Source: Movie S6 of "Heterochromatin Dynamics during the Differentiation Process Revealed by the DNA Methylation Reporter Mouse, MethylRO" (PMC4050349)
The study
The authors made a mouse carrying a red fluorescent reporter of methylated DNA and used it for live imaging of embryos, embryonic stem cells (ESCs) and ESC derivation. They also made an Oct4-EGFP knockin mouse to use as a cell-lineage reporter alongside it.

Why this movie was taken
It belongs to the description of the Oct4-EGFP knockin line, before its use in ESC-derivation imaging. Living mouse embryos are filmed during preimplantation development. Top panel: DIC (transmitted light). Bottom panel, same field: OCT4-EGFP (green), reporting Oct4, a gene associated with pluripotency. The red methylation reporter is not shown. The caption says filming starts at the one-cell zygote, but the first frame seems to include an embryo with two cells, so the starting stage is unsure. The clock starts at 00:00 and ends at 004:13:00, read as day:hour:minute (109 h); with 110 frames, this suggests about 1 h per frame. No scale bar; microscope settings are not stated for this movie.

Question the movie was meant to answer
When and where is OCT4-EGFP signal seen as the embryo develops?

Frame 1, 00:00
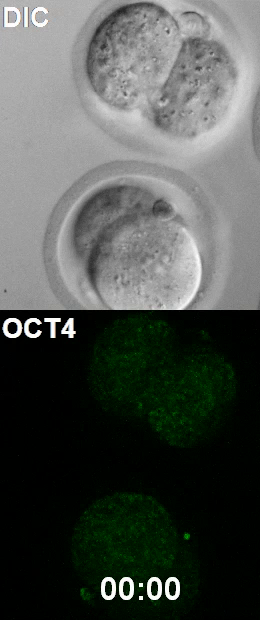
These are preimplantation mouse embryos, each sealed in its zona pellucida and living on stores the egg laid down. Cleavage divides the cytoplasm into smaller blastomeres without growth. In mouse embryos generally, the major wave of genome activation comes at the two-cell stage, compaction follows around eight cells, and the blastocyst then separates an outer trophectoderm from an inner cell mass. Oct4 encodes a transcription factor needed for a pluripotent inner cell mass; immunostaining elsewhere finds OCT4 protein without nuclear enrichment up to four cells, becoming nuclear from about eight cells (PMC5064760), and trophectoderm later shuts the gene down. The knockin reporter should show when nuclear OCT4 becomes visible and which lineage keeps it.

Both embryos appear to have completed first cleavage: one has two blastomeres side by side, the other two that overlap along the viewing axis, each with a small body beside them that is probably a polar body. So filming seems to begin at two cells rather than at the zygote. The blastomeres give only a faint, grainy signal throughout the cytoplasm, with no brighter nucleus. That pattern fits autofluorescence from yolk-like inclusions and metabolic cofactors, but maternally supplied OCT4-EGFP held in the cytoplasm could look similar; the frame cannot separate these. Embryonic reporter expression is therefore not yet convincing, although Oct4 transcription could already have started, because EGFP must be translated and mature before it shines.

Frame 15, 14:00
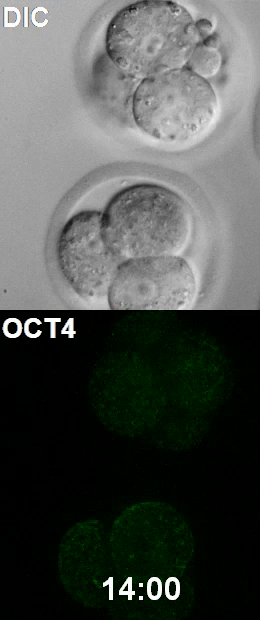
Both embryos have completed second cleavage, with all four blastomeres dividing between about 07:00 and 08:00. Each original blastomere has split into smaller, rounded daughters inside an unchanged zona. Three are in focus per embryo; in the upper embryo the fluorescence channel, which samples other depths, shows four cell outlines at 08:00, as expected if the cells pack in a roughly tetrahedral arrangement. The quiet hours before division fit the extended G2 of mouse two-cell embryos, when the major wave of genome activation normally occurs, although filming began partway through that stage. By 14:00 some daughters have rebuilt a round nucleus containing a nucleolus, so they are back in interphase. The upper embryo also gained small bodies beside its blastomeres around cleavage, probably cytoplasmic fragments.

The upper embryo's grainy signal gathers into brighter patches inside the dividing cells at 07:00–09:00 and then spreads and dims. Because it stays grainy, this is probably autofluorescent organelles redistributing around division rather than new reporter. The re-formed nuclei do not stand out, which also argues against reporter synthesis; photobleaching or loss of a maternal contribution could add to the dimming. Any Oct4 transcription begun at the two-cell stage has not yet yielded detectable nuclear EGFP.

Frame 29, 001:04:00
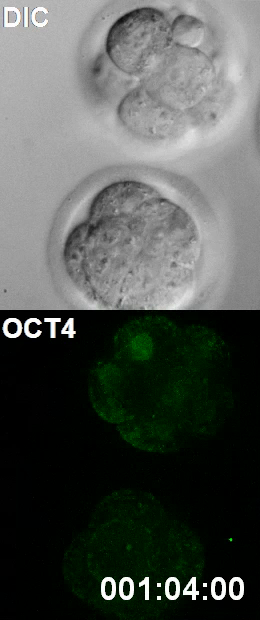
The embryos have gone through third cleavage, and the lower one now appears to be starting compaction. Its four-cell blastomeres stay intact until about 21:00 and are smaller, more numerous cells by 23:00. Over the next five hours these cells flatten together and their boundaries become hard to see, though two still bulge. In mouse embryos generally, E-cadherin adhesion and cortical actomyosin tension drive this change. The upper embryo divides slightly later, around day 1, 00:00, and its blastomeres remain rounder and more separate, so it has compacted less.

The first plausible reporter signal follows that division in the upper embryo: one blastomere contains a round, nucleus-sized bright area from about 01:00 on day 1, and by 04:00 it is more than twice as bright as its surroundings, with fainter nuclei emerging in neighbours. This places onset at about the eight-cell stage, when OCT4 becomes nuclear in fixed mouse embryos (PMC5064760). Comparable nuclei in the lower embryo are not evident, so onset may vary, or focus may hide them. The grainy ring in the upper embryo at 21:00–22:00 has a dark centre and is gone by 00:00. It lies near a cytoplasmic fragment but is offset from it, so it may be autofluorescent organelles around a nucleus about to divide, or the fragment itself; either way it is not nuclear reporter.

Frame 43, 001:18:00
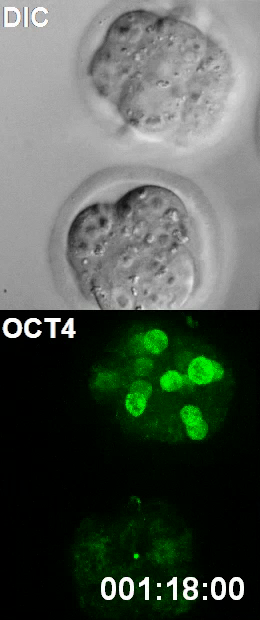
The upper embryo is now clearly making OCT4-EGFP, and it compacts and appears to enter fourth cleavage. At least three nuclei are distinct by 06:00 and about six or seven by 08:00, all brightening steadily while the cytoplasm stays dim. Such strong nuclear enrichment suggests that EGFP is attached to OCT4, since free EGFP spreads through whole cells, as it does in a CAG-EGFP embryo from the same study; darker spots inside the nuclei are probably nucleoli. Its blastomeres flatten together between about 06:00 and 09:00, a few hours after the lower embryo's.

From 13:00 smaller, paired nuclei appear. At 14:00 one cell bulges and glows diffusely, with a compact nucleus back there an hour later, and at 16:00 another region glows diffusely, as expected when nuclear envelope breakdown releases the protein during mitosis. The daughters are bright again by 18:00, so expression persists through division. Brightness differs between nuclei, but depth could explain this, so no lineage difference is established.

The lower embryo compacts first and probably enters fourth cleavage first too: after its outline becomes smooth at 08:00–09:00, cells round up and bulge from it at 10:00–12:00. Grainy brighter patches precede this, but its overall signal stays flat while its neighbour's climbs, and no nuclei become convincing. It probably lacks the knockin allele, though impaired expression remains possible.

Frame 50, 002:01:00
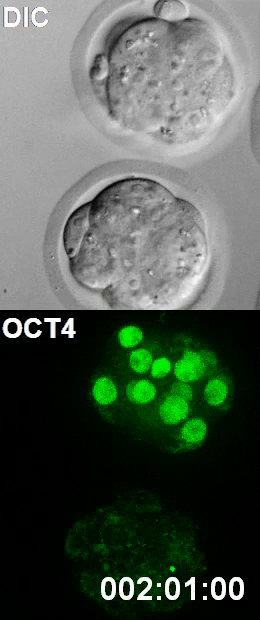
The upper embryo is now a compacted morula of roughly 16 cells that keeps OCT4-EGFP on throughout. About nine nuclei are discernible at 19:00 and about a dozen from 22:00 onward. Some of this gain may be late fourth-cleavage daughters, but the embryo also turns in its zona, bringing hidden nuclei into focus. From 22:00 the nuclei stay discrete and bright with no diffuse mitotic glow, so most cells are probably in interphase, rebuilding OCT4 after division.

Both peripheral and central-looking nuclei are strongly labelled, and the projected view cannot separate inner cells from outer ones. Oct4 is therefore not visibly restricted to one lineage, as expected before trophectoderm represses it, and no blastocyst cavity has appeared.

The lower embryo is lobed, with smaller cells at its margin. Since its cells were already rounding for division at 10:00–12:00 on day 1, it has probably finished fourth cleavage and may be starting the next round. It still lacks nuclear signal while developing on, which strengthens the idea that it carries no knockin allele.

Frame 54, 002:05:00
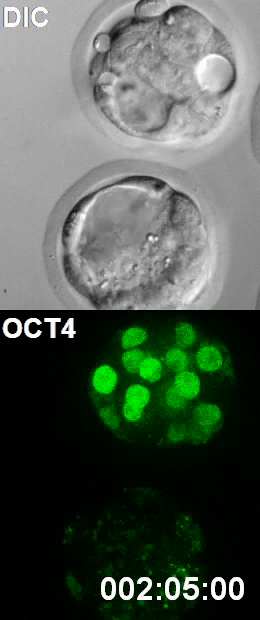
Both embryos are now cavitating, turning from morulae into early blastocysts. In the lower embryo, a clear area appears by about 03:00–04:00 and by 05:00 is a large cavity, while the lobed margin smooths and the cells around the cavity thin into a rim. In mouse embryos generally, outer cells seal with tight junctions and pump sodium inward; water follows, and small pockets between cells coarsen into one lumen (PMC8445475). The upper embryo starts later: at 04:00 a small, bright, lens-shaped pocket opens between its cells, and at 05:00 a round, featureless body lies close by at the embryo's edge, probably a larger fluid pocket. A smooth-walled oval region at the opposite side could be a second pocket or a cell whose borders have come into focus.

OCT4-EGFP stays nuclear in about a dozen or more upper-embryo cells, including bright nuclei near the young pockets. Cavitation therefore begins before any visible Oct4 restriction; brightness differences could reflect depth. The lower embryo forms a blastocoel without convincing nuclear signal, so its lack of reporter does not mean developmental arrest.

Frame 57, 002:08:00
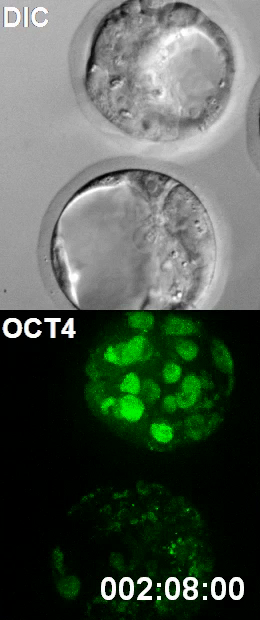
The upper embryo is passing through what is probably fifth cleavage while its blastocoel opens. At 06:00 several nuclei beside the cavity give way to diffuse cytoplasmic OCT4-EGFP, as expected after nuclear envelope breakdown. Discrete, often smaller nuclei return there at 07:00 as the glow shifts to neighbouring cells. By 08:00 the brightest nucleus opposite the cavity has also gone, leaving faint diffuse signal, so division is asynchronous. Daughters regain nuclear signal within about an hour or two, probably by re-importing inherited protein rather than making it anew.

The round body at the embryo's edge is a fluid pocket: it enlarges steadily into the blastocoel between 05:00 and 08:00, flattening the cells outside it into a rim. The smooth-walled oval region opposite is no longer visible from 06:00. If it was a second pocket, its fluid may have drained into the growing lumen, as known from lumen coarsening in mouse embryos, but the focal plane also changed, so this is a guess.

The lower blastocoel expands, leaving most cells massed at one side. Faint nucleus-sized patches at its opposite margin could be weak reporter or autofluorescence, so absence of the allele remains unproven.

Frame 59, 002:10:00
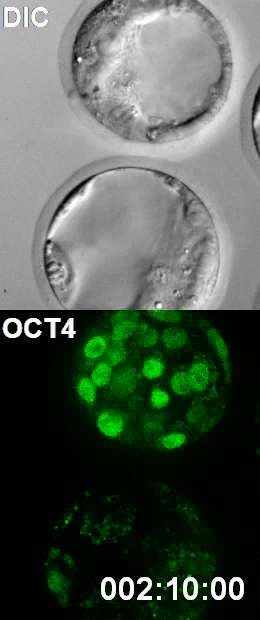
The upper embryo is expanding its blastocoel quickly while cells finish dividing. In two hours the cavity comes to fill more than half the embryo, gathering most cells at one side and stretching those opposite into a thin wall. The embryo also widens slightly, as expected if fluid entry is raising lumen pressure.

Small, irregular OCT4-EGFP bodies in the cell mass at 08:00 are replaced by compact oval nuclei at 09:00. By 10:00 some show a darker centre, probably a re-formed nucleolus, so these cells appear to be entering interphase. One neighbour's signal becomes broad and diffuse, perhaps another mitosis beginning. A flattened nucleus in the thin cavity wall still carries OCT4-EGFP, so morphologically trophectoderm-like cells have not lost it; its dimness could be dilution, depth or early repression.

In the lower embryo, a rim cell bulges into the large cavity. Signal there partly surrounds dark areas, and granular signal appears elsewhere in the wall, favouring cytoplasmic autofluorescence over nuclear reporter.

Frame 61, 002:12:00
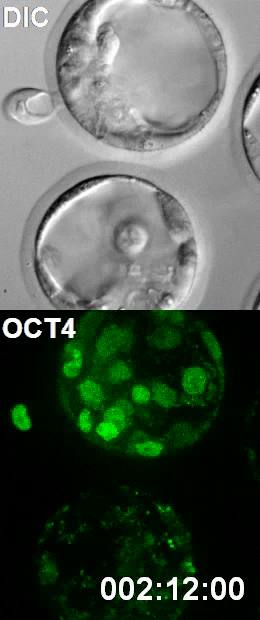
The upper embryo is beginning to herniate through its zona, driven outward probably by blastocoel pressure. A small nub in the zona beside the cell mass at 10:00 becomes a smooth bleb without clear nuclear signal at 11:00. By 12:00 the bleb holds a smooth, clear pocket and a bright OCT4-EGFP nucleus, so cytoplasm probably squeezed through first and a nucleus followed, with fluid already collecting outside. An elongated nucleus near the opening at 11:00 is a likely source. The narrow neck and still-visible zona suggest a local gap, whether enzymatic or pre-existing, rather than general dissolution; figure-of-eight hatching through such a narrow opening also starts mostly near the cell mass in other cultured mouse embryos (PMC5383253).

The diffuse glow low in the cell mass at 11:00 resolves into compact bright nuclei by 12:00, consistent with another mitosis. OCT4-EGFP remains on in wall and mass nuclei alike.

The lower blastocyst instead contracts slightly: its wall buckles at 11:00 and its diameter falls, implying fluid loss. A round cell now appears within or across the cavity, perhaps rounding for mitosis; known mitotic loosening of trophectoderm junctions could explain leakage.

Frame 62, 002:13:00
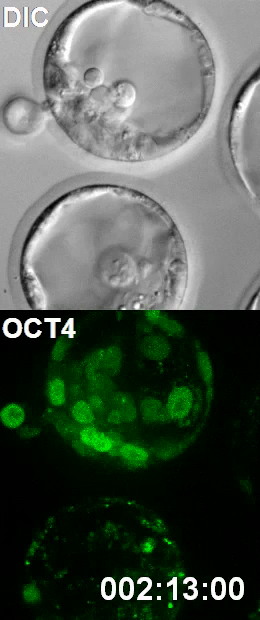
The upper embryo has passed a whole cell, or most of one, through the zona, and that cell is relaxing after the squeeze. The irregular hernia rounds into a near-sphere on a thin neck, and its OCT4-EGFP nucleus changes from kidney-shaped to round with an intact outline. The embryo stays fully expanded, so the narrow opening is not venting the blastocoel. A dim patch beside the neck could be a second nucleus or cytoplasm following.

Inside, smooth round bodies now bulge from the cell mass into the lumen. The largest coincides with broad, diffuse OCT4-EGFP, suggesting a cell rounding for mitosis; the smaller ones lack clear nuclei and may be blebs or fluid pockets. Nuclei along the outer edge of the mass stay compact and bright, while several facing the cavity look dimmer; with division and depth changing together, this is not lineage restriction.

The lower blastocyst re-expands slightly and its buckled wall smooths, so it has probably resealed. Two compact signals there leave weak reporter possible.

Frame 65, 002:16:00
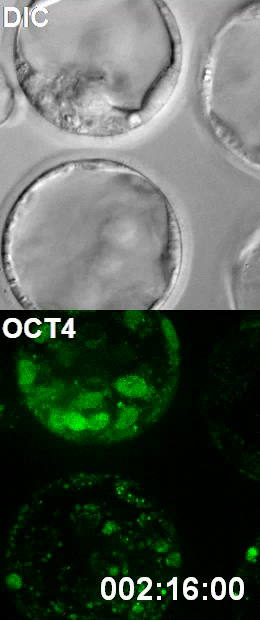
The upper embryo's hernia has inflated into a fluid-filled vesicle. By 14:00 it is larger and clear inside, with a thin wall, and by 15:00 its OCT4-EGFP nucleus is flattening. A second labelled body, probably a nucleus, now lies in the hernia, so the idea of one cell relaxing was too simple. Trophectoderm-like cells may be pumping fluid there, or blastocoel fluid may enter through the neck; the parent cavity stays expanded either way. Only the hernia's edge remains in view at 16:00.

The smooth round bodies bulging into the lumen disappear by 15:00 and the mass flattens, suggesting that the blebs were resorbed or their cells settled. A granular body that appeared beside them at 14:00 looks different and may be shed cell debris. Nuclei in the mass stay brightest, while those overlying the cavity look fainter at 16:00. This could be early trophectoderm repression, but focus may contribute, and an elongated wall nucleus remains labelled.

The lower blastocyst expands steadily, thinning its wall and closing on its zona, confirming that it has resealed. Its signal stays mostly granular.

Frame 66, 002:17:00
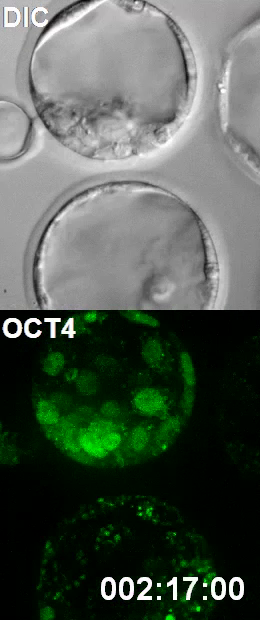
The upper embryo still has Oct4 active, or retains OCT4-EGFP, in both mass and wall, even though its blastocoel is fully formed. More of the embryo is now in view because the whole field shifted, so newly seen wall nuclei are not new onset. Their brightness is graded: the mass holds the brightest group, several nuclei over the cavity are dim, and others in the wall stay clearly labelled. This fits early, uneven Oct4 decline in trophectoderm, where long-lived protein could outlast transcription, but depth could produce the same gradient.

The bright nuclei of the mass, separate an hour ago, now overlap in one cluster, so its cells have probably shifted or the embryo has tilted. The broader glow there could hide a mitosis, but no nucleus clearly breaks down.

The hernia, back in view beside the zona, remains a clear, inflated vesicle with only faint signal. The lower blastocyst stays expanded, and its signal remains granular and mainly peripheral, still favouring autofluorescence.

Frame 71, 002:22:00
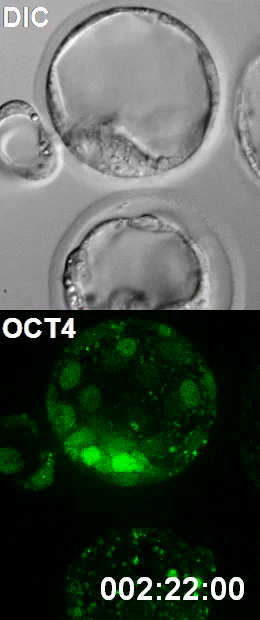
The upper blastocyst is now showing a more convincing lineage difference in Oct4. Two or three nuclei in the flattening, compact cell mass stay very bright, while nuclei around the wall are consistently dimmer. Because the contrast persists as the embryo shifts, depth alone is a weaker explanation. Trophectoderm is probably repressing Oct4 while inherited OCT4-EGFP lingers. Not every cell in the mass is equally bright; some may be overlying trophectoderm.

More cellular material also enters this embryo's hernia. A granular labelled body appears outside the neck at 19:00, a labelled strand spans the neck at 21:00, and by 22:00 thicker cytoplasm and a distinct nucleus surround the vesicle's cavity. Granular bodies seen in the blastocoel around 20:00 may be shed cell fragments.

The lower blastocyst buckles at 19:00, then collapses sharply by 20:00, leaving a wide gap inside its intact zona. Partial re-expansion by 22:00 implies resealing and renewed pumping after a sudden leak. Its signal remains granular.

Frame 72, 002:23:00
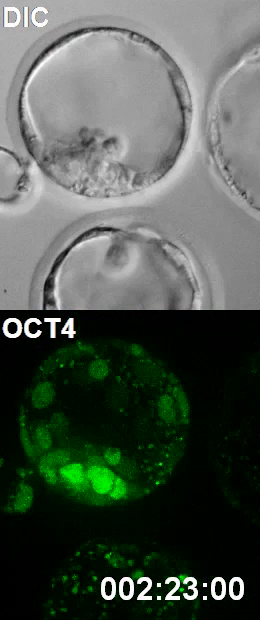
The upper blastocyst keeps its highest OCT4-EGFP in the cell mass, whose cells are rearranging or coming into a different view. At least three very bright nuclei are now discernible where two bright patches stood out before. A fourth, moderately bright nucleus faces the blastocoel and coincides with a rounded knob newly projecting from the mass. It could be a cell shifting toward the cavity or a recent daughter, but no breakdown of its nucleus was seen. Primitive endoderm arises at this surface in mouse blastocysts generally, though brightness alone cannot assign that fate. Wall nuclei keep their dimmer, nuclear signal, so Oct4 decline there looks gradual rather than a sudden loss.

The lower blastocyst continues to refill: its gap beneath the zona narrows and its wall smooths, supporting renewed pumping. One rounded body hangs from the wall into the lumen, perhaps a cell or fold not yet stretched flat. Its signal remains granular.

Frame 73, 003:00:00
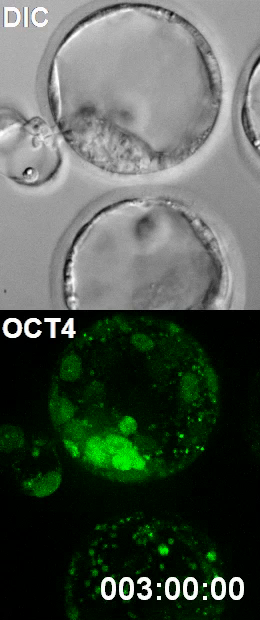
The upper blastocyst keeps its strongest OCT4-EGFP in the cell mass, where the bright nuclei now lie closer together, three or four overlapping in one cluster. The nucleus facing the blastocoel stays round and intact, brightens relative to its dimmer wall neighbours, and sits slightly apart from the cluster. It is therefore probably an interphase inner cell at the cavity surface, perhaps partly a clearer view after the embryo shifted; its fate remains open. The knob I described earlier is no longer sharp, so it may have been a transient bulge or a focus effect.

Beside the zona gap, a labelled patch has become narrow and elongated, possibly a nucleus deforming toward the neck. Outside, the hernia, now more fully in view, is a large clear vesicle with folded material at its neck and a flattened nucleus in its wall, resembling stretched trophectoderm. The parent wall has locally pulled off the zona nearby, but the blastocoel stays full.

The lower blastocyst remains expanded, its signal still granular.

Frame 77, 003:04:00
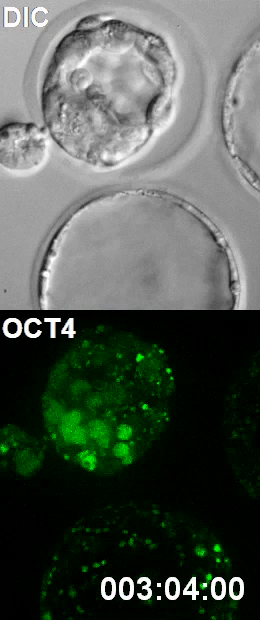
The upper blastocyst has lost much of its blastocoel fluid and collapsed. It is still full at 02:00, shrinks and buckles at 03:00, and by 04:00 has thick, folded walls and a wide gap beneath its zona. Its trophectoderm seal has probably failed, although active contraction could contribute. The hernia behaves partly independently: it crumples at 01:00 and refills by 02:00 while the parent stays full, then shrinks as the parent collapses. Its neck therefore probably does not freely connect the two lumens.

In the cell mass, the cavity-facing nucleus dims at 01:00 and is no longer distinct at 02:00. The overlapping bright nuclei become broad, irregular patches by 03:00, and by 04:00 about five smooth nuclear patches can be told apart, as expected when collapse shifts overlapping cells. Two small, round OCT4-EGFP bodies also lie side by side, with a grainy cluster near them. The pair may be new daughters, but condensed nuclei of dying cells would look similar, and the grainy cluster suggests breakdown of at least one cell. The mass stays brightest though dimmer overall, which need not mean Oct4 shutdown, given the changing depth and possible division or death.

The lower blastocyst expands further, pressing its thin wall against the zona; its signal remains granular.

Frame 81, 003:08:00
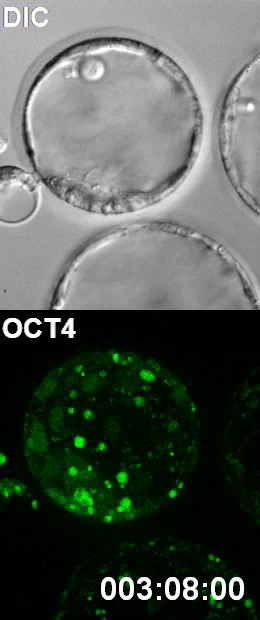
The upper blastocyst has resealed and pumped itself full again. Its lumen reopens by 05:00, nearly fills the zona by 06:00, and by 08:00 is bounded by a thin wall, with the cell mass flattened into a crescent. This argues against general death of the embryo: its trophectoderm can still hold and move fluid. The hernia also refills into a clear vesicle.

OCT4-EGFP changes more worryingly. The broad, nucleus-sized patches in the mass fade quickly over about four hours, while compact bodies of varied size, many smaller than neighbouring nuclei, become prominent in the mass and across the cavity. They are probably condensed fragments of dying cells or autofluorescent debris; compact bright bodies also occur in the lower embryo, which has no clear nuclear reporter, so their brightness should not be read as high Oct4 expression. No growing pair of interphase nuclei follows the small round bodies of 04:00, which fits death better than division. Flattening of the mass and a change of depth could exaggerate the loss. Wall nuclei remain large, oval and dim, consistent with Oct4 decline in trophectoderm, although stretching and bleaching could contribute.

The lower blastocyst stays expanded and granular.

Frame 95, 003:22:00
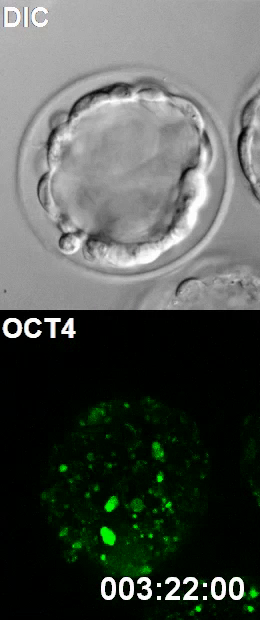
The upper blastocyst pumps, leaks and refills repeatedly, ending this interval in a sharp collapse. It partly deflates at 12:00 and again at 16:00, its lumen narrowing by about a sixth and its wall turning scalloped, and each time it is nearly full within one or two hours. It is widest at about 20:00, with its wall stretched thin against the zona; by 22:00 its lumen is more than a quarter narrower. Losing fluid releases wall tension, so the trophectoderm cells bulge individually. In other blastocysts, trophectoderm rupture has been reported to let blastocoel fluid escape (PMC5383253); contraction is also possible here. The hernia is well inflated at 12:00, just when the parent deflates, again suggesting separate lumens. It is only a small remnant by 15:00; it may have deflated or left the focal plane.

OCT4-EGFP is now more clearly lineage-restricted. Dim wall nuclei become hard to find by 17:00–20:00, while the cell mass, mounded at 15:00–17:00, keeps smooth signal, so some mass cells probably survive and still express Oct4, though far more dimly than at the start of day 3; the mass is obscured at 22:00. A grainy bright body at the mass's edge resembles a dying cell; the very bright compact one from 18:00 may be its condensed form.

The lower embryo has collapsed by 19:00, with granular signal.

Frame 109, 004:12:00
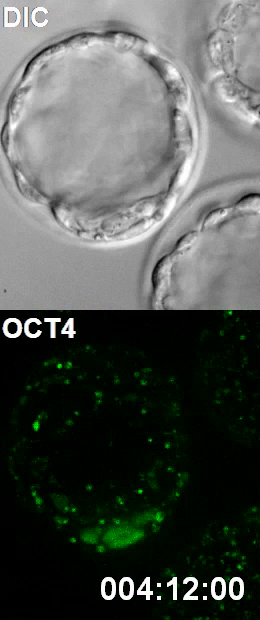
The upper blastocyst reseals and refills within about two hours, then cycles between full and partly deflated. By day 4, 00:00, its trophectoderm is again stretched thin against the zona. Its wall is scalloped at 01:00 and stretched once more by 03:00. It then deflates at 05:00, its lumen about a fifth narrower, and at 07:00, 10:00 and 12:00, with refilling in between; at 11:00 it is nearly full again. Pumping and leakage therefore alternate every few hours, sometimes from one hour to the next. The trophectoderm can still reseal, but it no longer holds pressure for long, and its main body never hatches.

OCT4-EGFP now marks the cell mass clearly and grows brighter there. A smooth patch persists from about 02:00 and from 05:00 to 12:00 nearly doubles in brightness, resolving into a few adjoining bright areas, probably overlapping nuclei of Oct4-expressing inner cells, matching the thickened crescent in DIC. Renewed Oct4 accumulation or more Oct4-positive cells could explain this, although a better view of the mass may contribute. Large wall nuclei are almost undetectable, consistent with Oct4 shutdown in trophectoderm. The wall retains only small granules, also seen in neighbouring embryos, so these are probably autofluorescent. The large compact bodies are gone from view by 01:00, perhaps cleared or out of focus.

The lower embryo has also refilled, its scalloped wall showing only granules.

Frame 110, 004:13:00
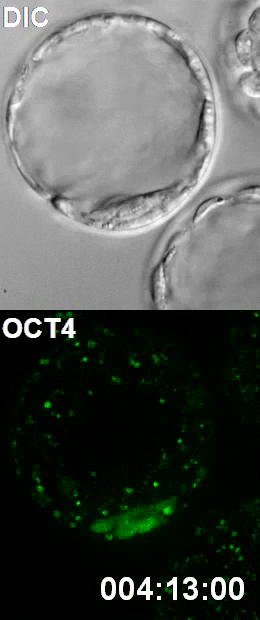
The upper blastocyst ends the movie by pumping itself full again, probably after resealing its trophectoderm. Within an hour its scalloped wall becomes a smooth, thin sheet against the zona and the embryo widens by roughly a tenth, back to the size it had at 11:00, so this is one more turn of its deflation and refilling cycle. The cell mass is pressed into a flatter crescent, as rising lumen pressure would do. The lower embryo's wall also stretches thinner, whereas the neighbour at the edge shows rounder, bulging cells and has probably deflated, so each embryo cycles independently.

OCT4-EGFP stays in the same adjoining, probably overlapping nuclei of the cell mass. Its persistence through this shape change supports inner cells retaining Oct4 expression. One faint nucleus-sized patch lingers beside the mass, perhaps residual protein in a trophectoderm cell; elsewhere the wall shows mainly granules. In this embryo, then, reporter signal appears during cleavage, spreads broadly through the morula and early blastocyst, and ends largely confined to the cell mass.

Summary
Mouse embryos cleave without growing, then build a pumping trophectoderm around a fluid cavity and an inner cell mass. Filming began at two cells, each embryo dividing again at about 07:00–08:00. Third cleavage followed by about day 1, 00:00, then compaction. OCT4-EGFP first appeared plausibly in one upper-embryo nucleus at day 1, 01:00–02:00, about the eight-cell stage, and brightened in about six or seven nuclei by 08:00. It dispersed during apparent mitoses and returned to daughter nuclei. Cavitation began around day 2, 03:00–05:00, with the reporter still on broadly. As the blastocoel expanded, wall cells stretched and their signal dimmed, while the cell mass stayed brightest, most convincingly from day 2, 22:00. The upper blastocyst herniated through its zona on day 2, collapsed on day 3 at 03:00–04:00 and 22:00, and partly deflated many times besides (day 3, 12:00 and 16:00; day 4, 01:00, 05:00, 07:00, 10:00 and 12:00), refilling each time, so its trophectoderm could reseal. The mass lost much of its nuclear signal around the first collapse, when compact, debris-like bodies appeared, but a smaller smooth signal survived and nearly doubled in brightness late on day 4. The embryo ended expanded at day 4, 13:00, with its main body unhatched and nuclear signal largely confined to the flattened cell mass.

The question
The movie answers this partly. In the upper embryo, signal is absent or indistinguishable from autofluorescence at 00:00, plausible at day 1, 01:00–02:00, and clear by 06:00–08:00. This fits fixed mouse embryos, where OCT4 becomes nuclear from about eight cells although the protein is present earlier (PMC5064760); cytoplasmic maternal reporter would be hard to tell from autofluorescence here. At day 2, 05:00 it fills a dozen or more nuclei, including those near the young cavity. Wall nuclei are still labelled at day 2, 16:00, about a third as bright as the brightest mass nuclei at 22:00, and almost undetectable on day 4, when nuclear signal remains nearly only in the mass. This fits Oct4 shutdown in trophectoderm, although no lineage marker confirms identity. Depth, bleaching and long-lived protein blur exact timing, and just one embryo is clearly reporter-positive. The lower embryo shows mainly granules, probably autofluorescence.

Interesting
First, OCT4-EGFP outlasts trophectoderm formation: wall nuclei stay labelled for more than a day after cavitation begins. Persisting protein after transcriptional shutdown could explain this. I am fairly sure of the lag, less of its cause. Nascent Oct4 RNA imaging, CDX2 staining and protein-turnover measurements would test it.

Second, blastocysts collapse and refill within hours, at different times in neighbouring embryos, and the upper one does so more often as it ages. Junction leakage, perhaps during mitosis, could relieve pressure, though contraction or light stress is possible; frequent collapse has been linked to poor hatching in mouse (cited in PMC5383253). The cycles are clear; their trigger is not. Junction and myosin reporters, lumen-pressure measurement, Na/K-ATPase inhibition and reduced illumination would help.

Third, the upper embryo pushes cytoplasm and nuclei through a narrow zona opening, and the hernia inflates into a vesicle that crumples while the parent stays full and is inflated while the parent deflates. It may be a semi-independent trophectoderm lumen. Herniation is certain, separate pumping a guess. Dye injected into the blastocoel would test continuity; ZO-1 and CDX2 staining would test identity.

